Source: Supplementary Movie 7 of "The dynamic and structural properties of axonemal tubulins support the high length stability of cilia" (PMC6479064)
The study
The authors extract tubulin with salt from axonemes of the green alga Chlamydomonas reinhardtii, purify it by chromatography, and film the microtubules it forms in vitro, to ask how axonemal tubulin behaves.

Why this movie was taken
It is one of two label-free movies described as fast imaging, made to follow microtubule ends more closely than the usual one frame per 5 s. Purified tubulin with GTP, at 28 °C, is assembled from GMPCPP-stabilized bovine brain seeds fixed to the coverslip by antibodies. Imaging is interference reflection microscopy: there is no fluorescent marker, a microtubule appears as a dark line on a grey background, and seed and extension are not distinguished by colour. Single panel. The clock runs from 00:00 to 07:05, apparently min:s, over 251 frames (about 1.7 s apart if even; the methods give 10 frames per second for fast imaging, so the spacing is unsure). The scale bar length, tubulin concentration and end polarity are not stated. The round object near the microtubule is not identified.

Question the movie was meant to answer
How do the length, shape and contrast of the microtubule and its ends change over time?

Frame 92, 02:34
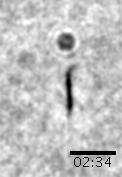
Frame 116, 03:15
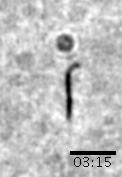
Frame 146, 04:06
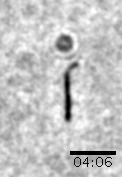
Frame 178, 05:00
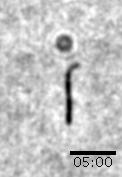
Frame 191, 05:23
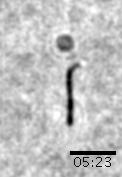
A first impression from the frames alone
A tight, same-sided bend lasts about three minutes and is hard to explain as a free intact microtubule. Seen: the end turns through a large angle with a bend radius of roughly a fifth to a quarter of the scale bar, always to the same side, for about three minutes, without swinging to the other side. Established: an intact microtubule has a persistence length of order millimetres, so thermal bending this tight is extremely improbable at any plausible bar length. Inference: the bend needs intrinsic curvature (an open sheet or incomplete wall), a lattice hinge at its base, or a tip held by the glass. This weakens a free bent tube but not a pinned or hinged one. A micrometre-scale curved end that outlives its catastrophe would be an unusual end state.

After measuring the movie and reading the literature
A long-lived curved microtubule end, already reported
The end of one microtubule built from algal cilia tubulin stays hooked to one side for over three minutes and then opens within seconds, which the paper already shows and explains as a partly built, naturally curved wall.

What cannot be tested here comes first: the movie gives no protofilament count, no height and no comparison with a non-sticky surface, so the cause of the bend is inferred.

The hook itself is real, in one filament. The upper end turns by 79 degrees on average over frames 101-194, to the same side in 94 of 94 frames, while the same tracer reads 1 degree before and -2 after. It begins near frames 67-72 and opens at frames 199-206, so it lasts about 3.7 minutes. If the bar is 3 um, as its pixel length in Movie 2 implies, the arc is about 1 um with a mean radius of 0.8-1 um.

The reader's list of causes can be narrowed. After drift correction, the dark full-wall boundary falls from 14 to 6 px as the hook forms while the distal end stays at 16-17 px and then reaches 25-27. Part of the end shrank, part stayed and lengthened. The hook is about half as dark as the shaft. The turn is spread along the arc: 45-61% in its inner half, against 50-53% for a uniform bend, 64-69% for a rod loaded at its tip and over 100% for a hinge. Before opening, the dark boundary climbs 4 px while the angle goes from 71 to 79 degrees. An incomplete curved wall that fills in explains this most simply.

Three measurements speak against a firm conclusion. Some blocks are nearly as close to the pinned rod as to uniform curvature. The distal spot is darker than the middle of the hook, and in Movie 1 the distal part goes dark within one frame while the base stays dim, so height probably contributes to darkness. The tip's stillness cannot tell a stiff sheet from a stuck end. A sheet with a stuck tip remains possible.

Curved dim ends occur in 3 of 4 other axonemal movies opened (Movies 1, 8, 9), and none is seen in the brain-tubulin Movie 2. Only Movie 8 repeats a hook after a catastrophe.

The paper reports all of the main point. Fig. 4h is four frames of this movie, its title names stable curved protofilaments, and the authors argue from dimness and curvature for unclosed sheets, with curvature histograms, electron microscopy and a model. Kinesin-5 gives similar curved ends in another system. What is left is an order of events seen once and not repeated in Movie 1. The finding is sound but already published.

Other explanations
1. Incomplete curved sheet that is also transiently stuck at its tip: about 15%. For: dark distal spot, no excess fluctuation, opening in about 10 s after minutes of stillness, some base-weighted blocks. Nothing measured excludes it.
2. Complete tube bent with its tip stuck: about 8%. For: the same. Against: half darkness of the middle, bend appears as the full wall retreats, no hook in the brain-tubulin movie. Stillness does not discriminate: a sheet with persistence length of 100 um or more would move less than the tracking noise (inference).
3. Hinge at the base: about 2%. Against: synthetic hinge over 1.0, data 0.45-0.61.
4. Free complete tube bent thermally: under 1%. Against: one side in 94 of 94 frames.
5. Out-of-plane bend or imaging artefact alone: about 2%. Raised by a reviewer; the in-plane turn is directly seen and the TIRF movie shows a hook by eye. Height may still affect darkness.

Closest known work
PMC6479064 (opened; source): same filament, same reading. It lacks only the shape comparison and the timing.
PMC4600729 (opened passages): with dimeric kinesin-5, 34 of 47 microtubules had plus ends curved at least 90 deg, read as protofilament bundles that straighten into the lattice. Same: long curved ends that later straighten. Differs: motor needed, growing ends rather than after a catastrophe.
PMC7041679 (opened passages): CLASP2 binding to curved protofilaments; background only.
PMC7387542, PMC5515574, PMC4790857 (abstracts only): small flared tips, protofilament elasticity, and transient pinning that bends microtubules in cells.
Left as new: only the within-movie order of darkening and opening, n = 1.

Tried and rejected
Movie 1 as a repeat of base-first filling: failed. Tip fluctuation as a pinning test: cannot discriminate. Circle fits gave unstable radii (0.6-1.3 um), and the low-threshold trace ran past the end in frames 225-251 (a false 67 deg); not used. Boundary positions of a check were not corrected for drift and are replaced by a check. Hinge rejected by synthetic shapes. Movie 8 angles near zero after frame 180 are tracer failures on a faint hook. One Movie 2 filament reads a steady 7-21 deg offset without a visible hook, so the tracer's floor there is up to about 20 deg. The round body does not touch the hook in the frames viewed.

